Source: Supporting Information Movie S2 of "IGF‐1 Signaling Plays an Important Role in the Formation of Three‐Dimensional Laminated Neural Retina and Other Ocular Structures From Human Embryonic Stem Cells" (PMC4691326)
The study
The authors differentiate human embryonic stem cells (line H9) as floating embryoid bodies (EBs) in three-dimensional culture, in a minimal medium with B27 and later N2 supplements, for up to 90 days. They compare EBs with and without added IGF-1 for the formation of retinal and other eye tissues.

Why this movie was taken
To follow the gross shape of one floating EB over time in a BioStation CT incubator-microscope. It is a single-panel, greyscale transmitted-light movie with no fluorescent marker. If it is Movie S2, the EB is a control (no IGF-1); Movie S3 would be IGF-1-treated. Days covered, frame interval and scale are not given. No structure is labelled in the frames. Overall brightness differs between the first and last frames.

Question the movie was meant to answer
How, if at all, do the outline, surface and tissue at the edge of a floating EB change during differentiation?

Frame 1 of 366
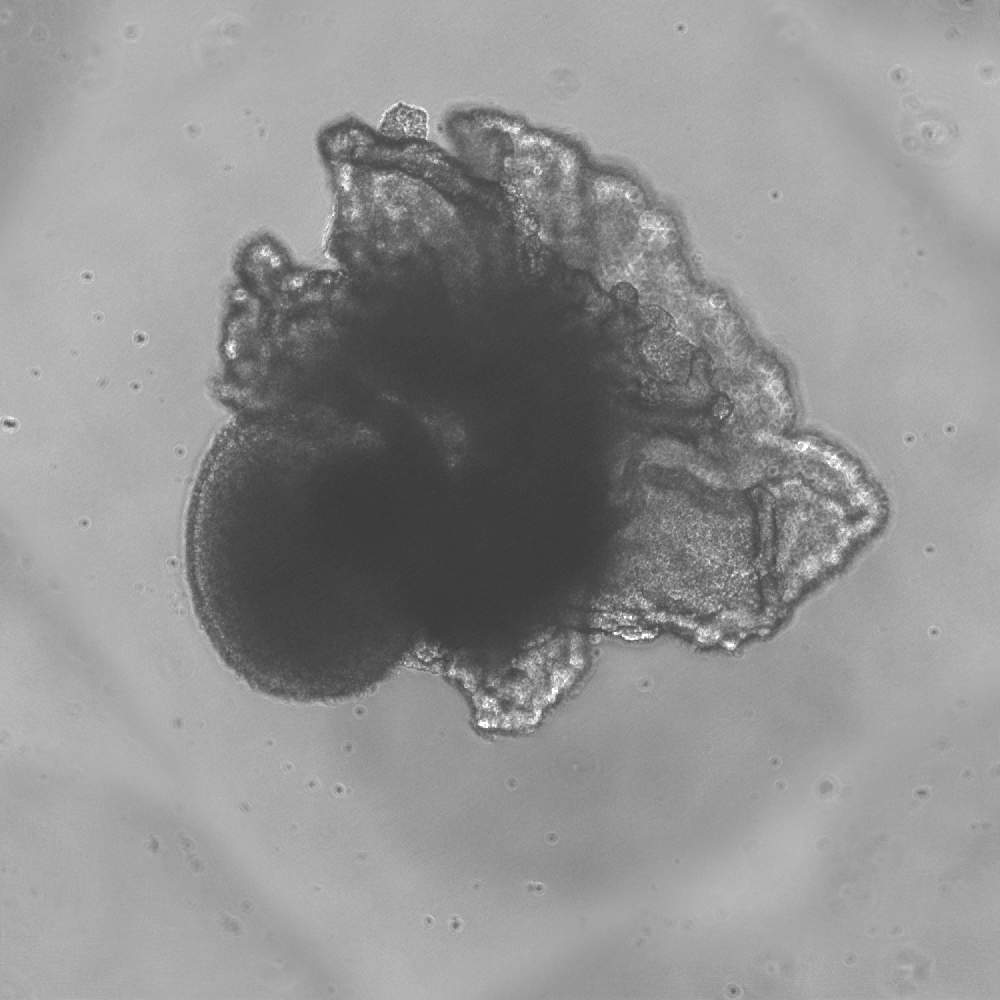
This embryoid body is a floating aggregate of human embryonic stem cell progeny that organises itself without a dish surface to spread on. In B27/N2 minimal medium, such cells are known to drift toward neural fates: they polarise into neuroepithelium, which can bulge into vesicles and, in the eye field, fold into optic-cup-like shapes as cells proliferate, constrict apically and pump fluid into lumens. IGF-1 receptor signalling supports growth, survival and eye-field identity in other systems; this body is probably the untreated control, so the movie tests what its edge tissue does unaided.

Differentiation is already well under way, because the body is no longer a simple sphere. Its core is too thick to transmit light, so cell arrangement and any necrosis there stay hidden. One side carries a smooth, rounded lobe with a thin, paler, even rim, as expected of a compact, continuous epithelium, possibly neural. Most of the remaining margin forms thin, translucent, pleated sheets and pouches, some apparently enclosing fluid, with ridges where walls fold or overlap. These could be cystic non-neural epithelium or thin neuroepithelium; shape alone cannot identify retina, and I see no clear pigmented patch, since darkness here mostly reflects thickness. One still frame cannot show whether any part is growing.

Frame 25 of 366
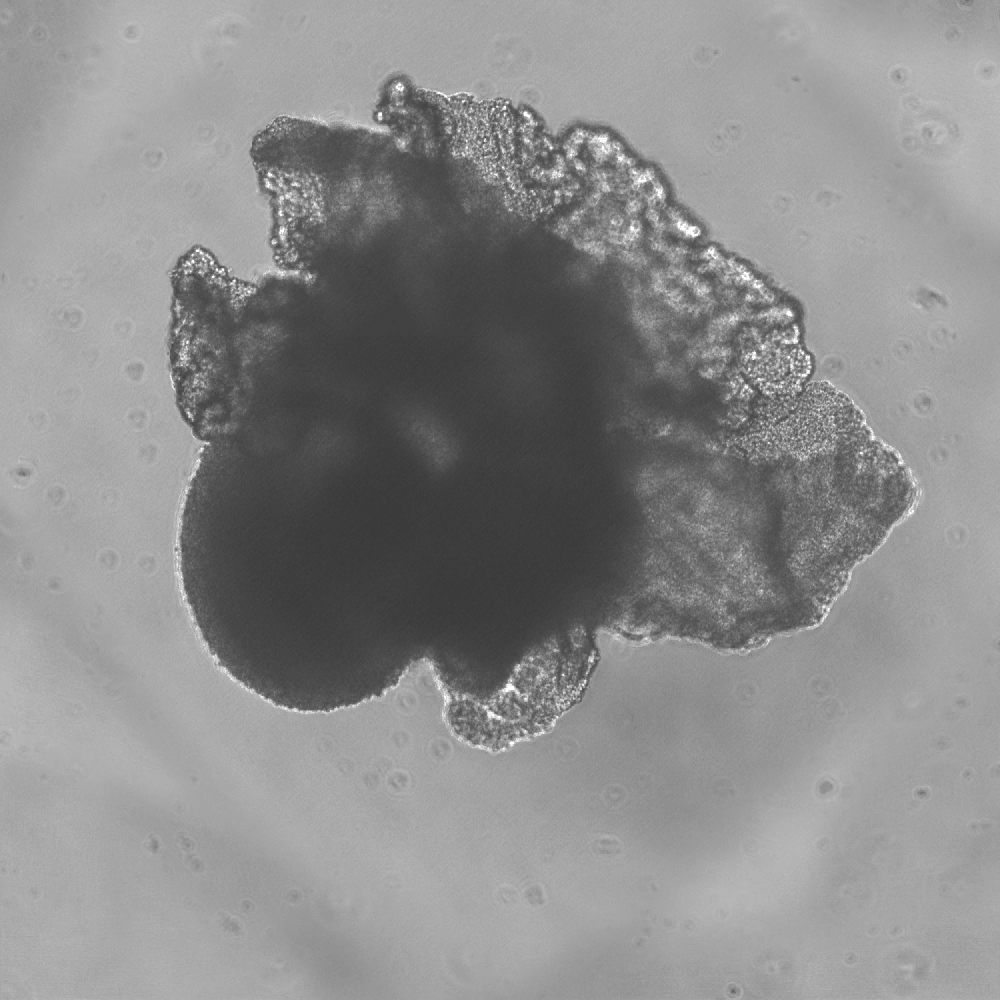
The embryoid body is enlarging and refolding its edge. Its silhouette gains about 14%, most clearly where the two flaps above the lobe swing outward, while the lobe bulges only a little more and stays smooth. Proliferation, fluid entry and tissue unfolding could all contribute, though tilting of this floating body could mimic part of the gain.

The opaque part of the body grows as well, by roughly a fifth. It covers the paler seam between lobe and core, mostly at the end of the interval, as expected if cells are accumulating there or sheets are overlapping.

The thin sheets change unevenly. The long sheet opposite the lobe becomes creased and knobbly, whereas the pointed pouch keeps its shape and its inner ridge, which only blurs as focus moves. The granular flap surfaces are probably cells newly in focus.

The lobe's pale rim also fades as the focal plane shifts. That loss therefore does not count against a continuous surface layer, but it does not confirm one either.

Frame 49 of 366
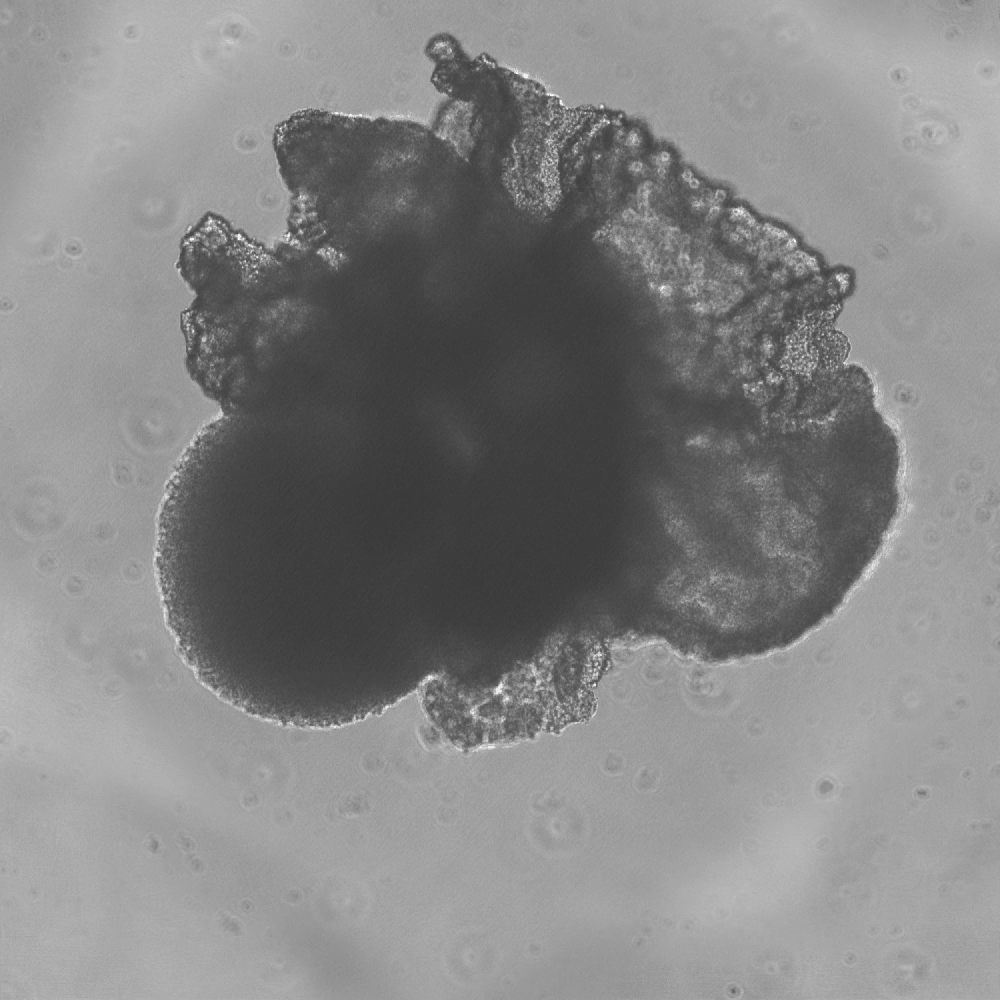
The embryoid body keeps enlarging, by about a further 10%, and reshapes its margin most strongly where the pointed pouch becomes a broad, rounded dome. The pouch first reaches slightly farther out while still pointed, with its inner ridges sharp. Between that view and the next its tip rounds off and draws back a little; a darker border appears at the same step and thickens afterwards. Fluid pressure could round the wall and cell crowding or epithelial thickening could darken it, but an inward-rolled wall or a tilted body would look similar. A neuroepithelium could thicken this way, though nothing here identifies retina.

The smooth lobe swells outward, mainly late, its attachment to the core widens, and its surface begins to show fine, cell-sized beads. Opaque tissue spreads by more than a quarter and the pale spot in the core fades, consistent with proliferation or added overlying tissue. Meanwhile the thin sheets keep creasing, and the flap at their end stands up as a narrow, knobbed projection; slight rotation probably contributes.

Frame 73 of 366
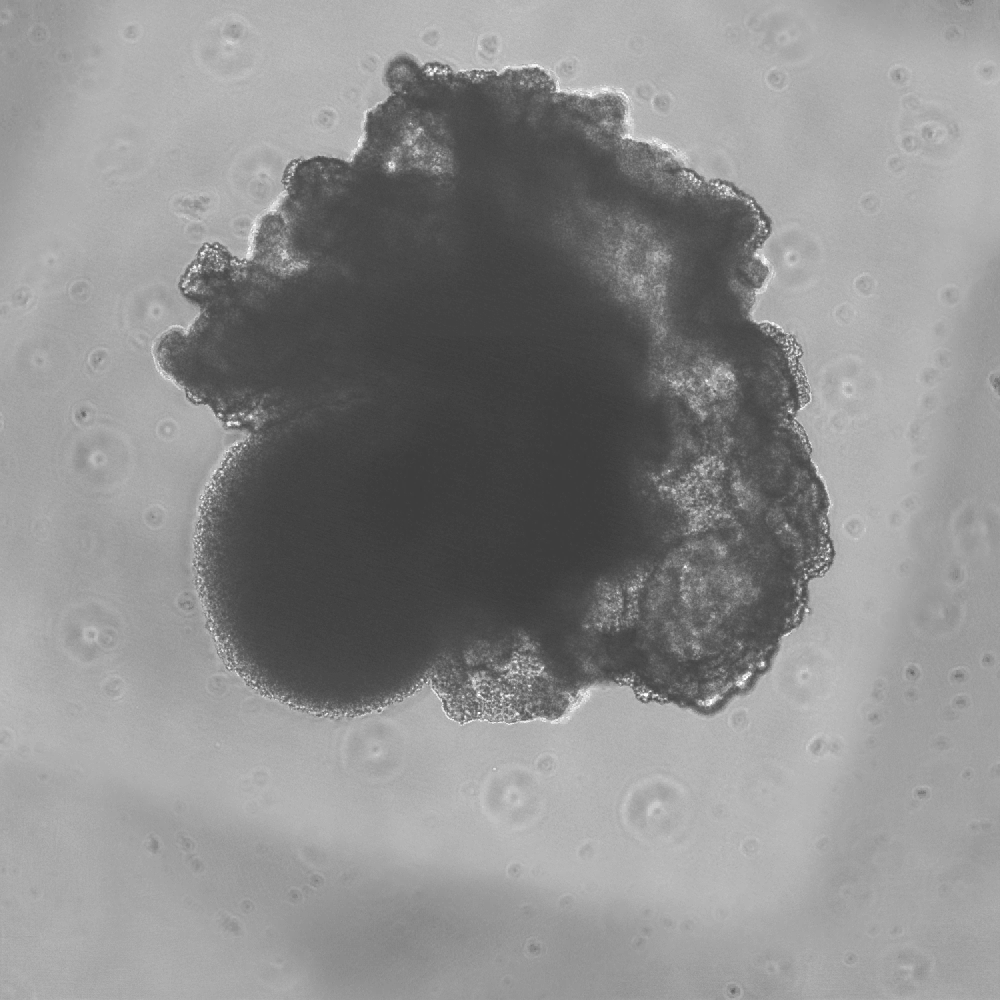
The embryoid body first reaches its largest size, a few per cent beyond the last view, and becomes more opaque. Its silhouette then falls by about 13% between one recorded view and the next. Before that drop, loose, rounded bodies collect beneath the dome beside the lobe-side fringe, and dark specks sit along the dome's finely scalloped border. This is consistent with cells leaving the surface, though drifting debris could also lodge there. The lobe's surface is now a clear layer of cell-sized beads.

At the drop, the flaps shorten, the sheets crowd together and the dome narrows to granular folds around a paler, rounded compartment, which could be a fluid-filled vesicle or a thin wall seen face-on. The cloud beneath the dome vanishes and the background changes at the same step, so handling or medium exchange probably disturbed the body. A complete roll is unlikely, because lobe, flaps, knobbed projection, long sheet, dome and fringe keep their order around the margin. A modest tilt, or deflation and retraction of the thin sheets, would fit; one view cannot separate them.

The smooth lobe keeps its place and curvature, consistent with compact, cohesive tissue.

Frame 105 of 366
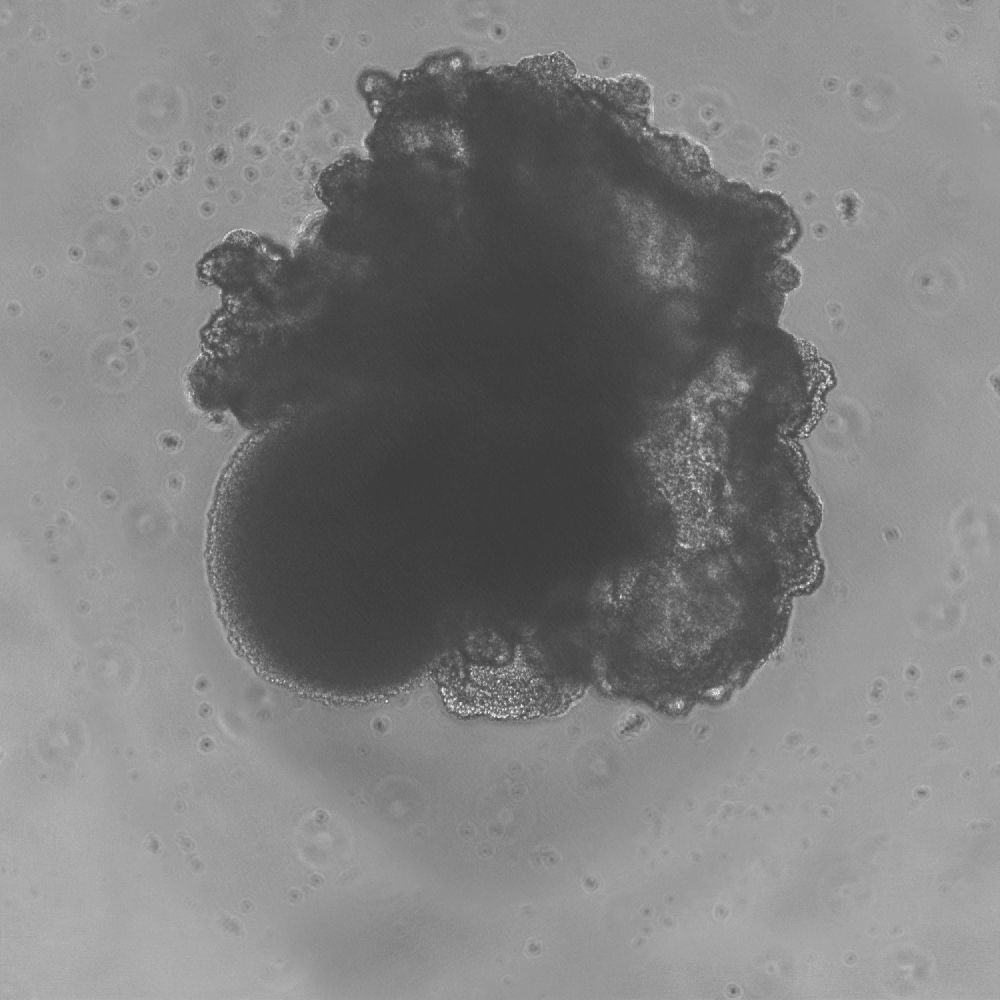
The embryoid body holds its overall size while its thin margin becomes more lobulated, and it is probably shedding cells. A loose cloud of rounded, cell-sized bodies appears early beside a notch in the folded margin, stays for most of the interval, then is gone as scattered particles appear near the flaps on the opposite flank. Dying cells extruded from the surface would look like this, but settled debris is possible. The cloud's loss coincides with a changed background, so medium exchange or handling probably dispersed it.

At that notch, a ragged knob becomes a compact bead, and neighbouring folds look rounder. Cohesive cells may be minimising exposed surface, although overlapping folds of one sheet would look alike. Inside, separate pale patches join into one granular strip, suggesting overlying folds slid apart, though slight tilting contributes.

The smaller profile does not relax back, even when the background changes again, so a brief contraction is unlikely; a lasting tilt or retraction of the sheets remains possible. The smooth lobe is edged by a continuous, beaded surface layer, whose identity is unknown.

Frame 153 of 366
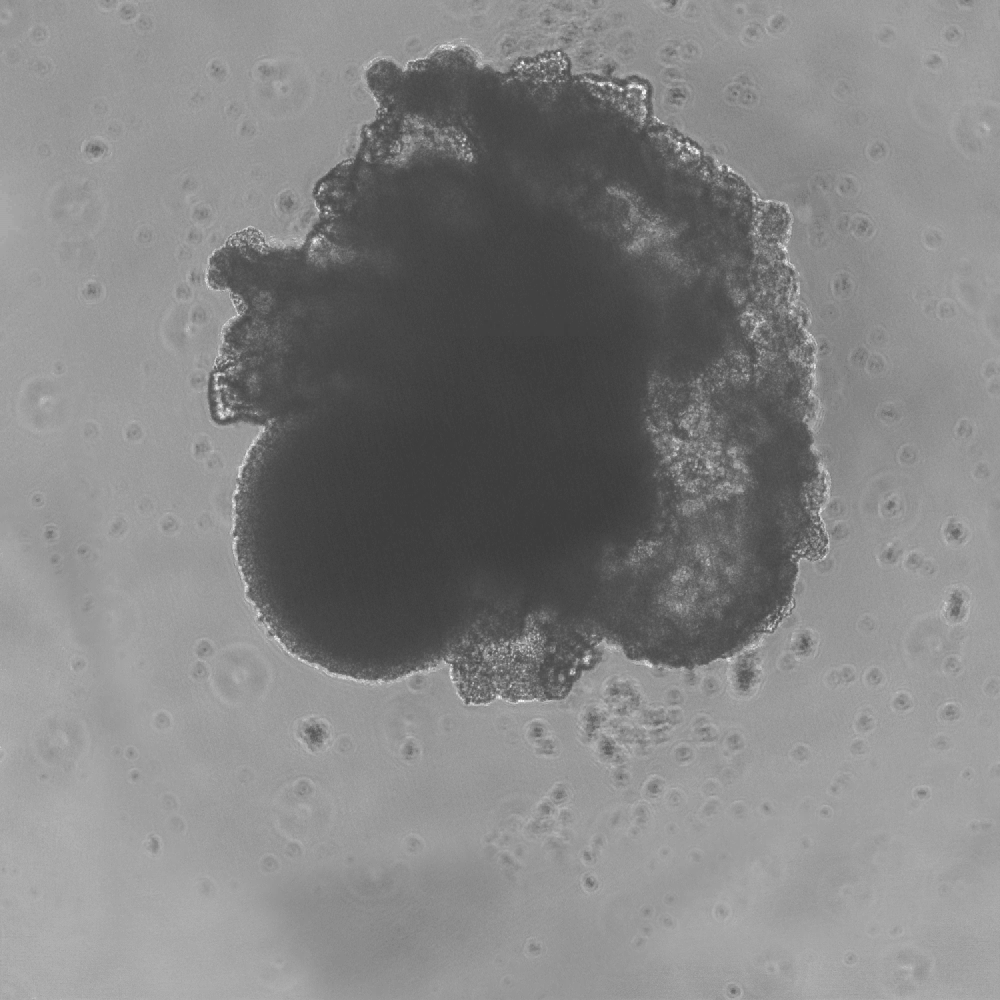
The embryoid body continues to lose cells or fragments from its surface while its folded edge opens into thin sheets. Rounded, cell-sized bodies gather as clumps beneath the dome about midway through the interval and persist, with more beyond the opposite margin by the end. This strengthens the case for shedding, probably of dying cells, although handling could resuspend old debris.

The margin changes little at first, then shifts in the same step as the clumps become prominent. On the outer flank, dark beads give way to a translucent, granular sheet, and the flap beside the lobe ends in a clear, thin-walled pouch. Folded epithelium may be unfolding and the pouch may hold fluid, but a tilt would reveal the same walls.

The silhouette shrinks by about 4% and opaque tissue retreats by about a tenth, so growth is not evident. Compaction, cell loss and tilting could all contribute. The lobe keeps its curvature; its rim looks thinner and brighter as focus changes, so thinning of the surface layer is not shown.

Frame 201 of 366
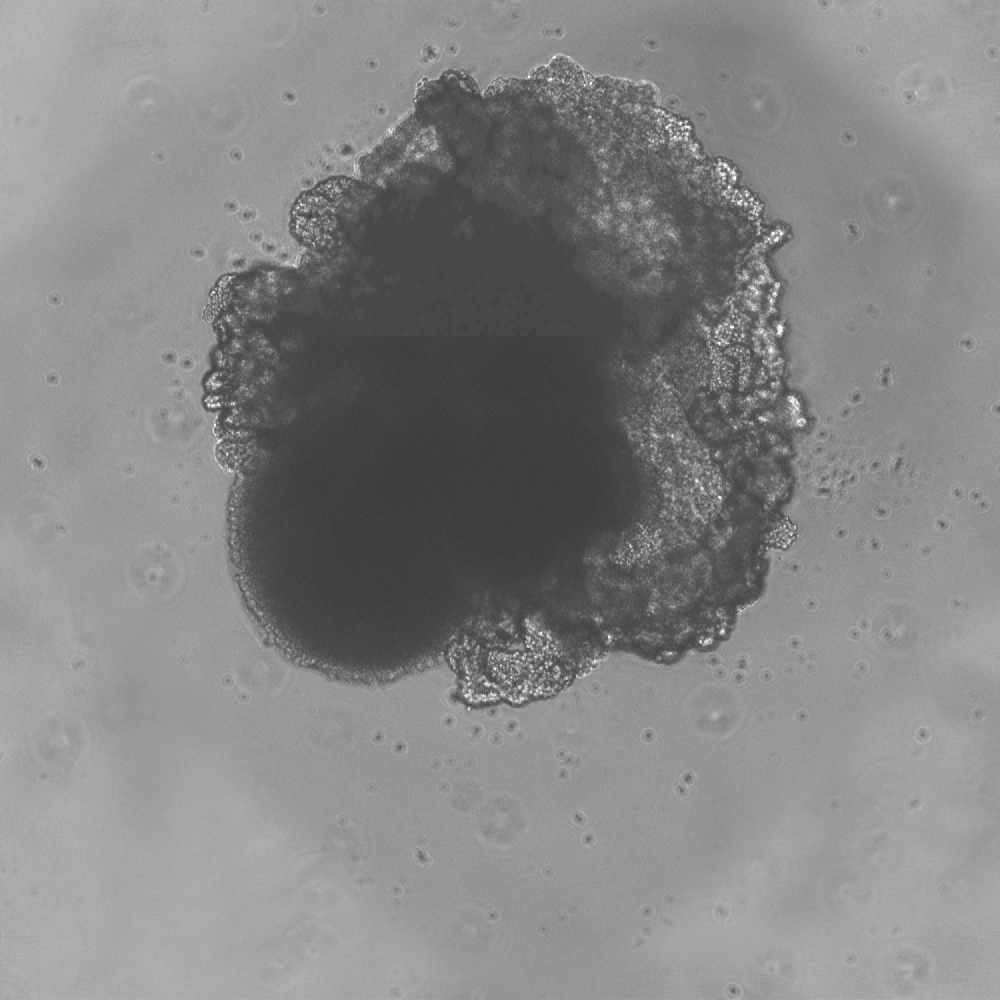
The embryoid body slowly loses silhouette, about 6%, as its thin margin refolds into a more cobbled sheet, and it probably goes on shedding cells. Along the outer flank, the smooth-edged sheet resolves into small, rounded bumps about the size of cell clusters, as if cells were rounding up or the sheet were buckling. The dome's border also becomes scalloped, and the clear pouch beside the lobe gives way to granular lobules. Most of this appears in one step as the old debris vanishes, so medium exchange with a slight tilt probably contributes; the pattern then largely persists. Fresh clusters of small bodies later gather by the outer flank, supporting renewed shedding.

At the end of the interval, tissue at the pole opposite the lobe becomes more translucent. The background changes in the same step, so a further disturbance that unfolded or tilted this tissue is more likely than gradual thinning.

The lobe keeps its size, and its rim shows a continuous, finely beaded layer of cell-like units, supporting an epithelium of unknown identity.

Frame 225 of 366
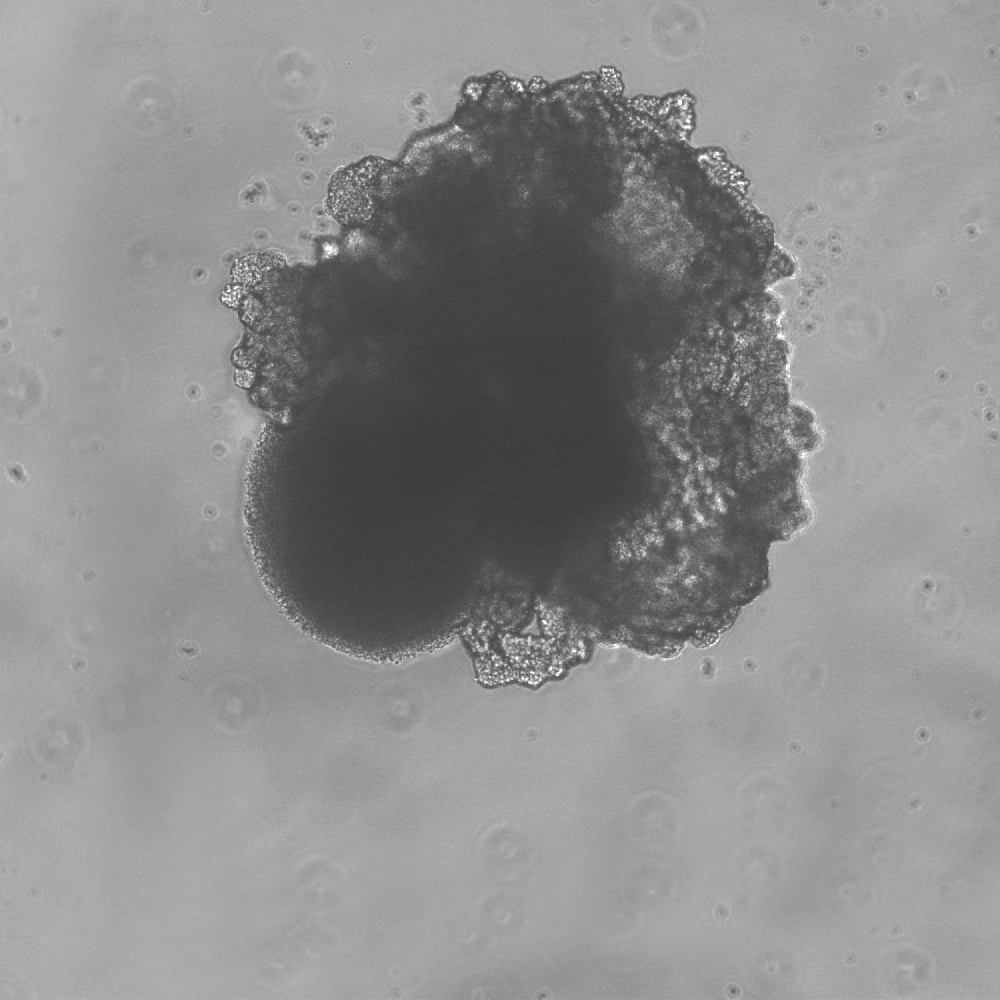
The embryoid body keeps its arrangement for most of this interval while losing a little more silhouette, then its thin margin rearranges abruptly. The narrow peg on the outer flank and the cloud of shed bodies beside it persist until late. The cloud then disappears as the peg gives way to a rounded bud, the beaded strip inside it broadens into a granular sheet, and the pole opposite the lobe breaks into separate knobs. The background changes at the same step, so medium exchange probably flexed or tilted these pliable folds, although cohesive cells could also have rounded up into buds. Small clusters already lie near the folded notch and outer flank, consistent with continued shedding or resettled fragments.

The smooth lobe keeps its size and curvature while the flaps deform, suggesting firmer, more cohesive tissue. Its beaded rim looks thinner, but focus changed too, so thinning of the layer is unproven.

The pole has darkened again, so its earlier translucency reflected reversible folding or viewing angle rather than lasting thinning.

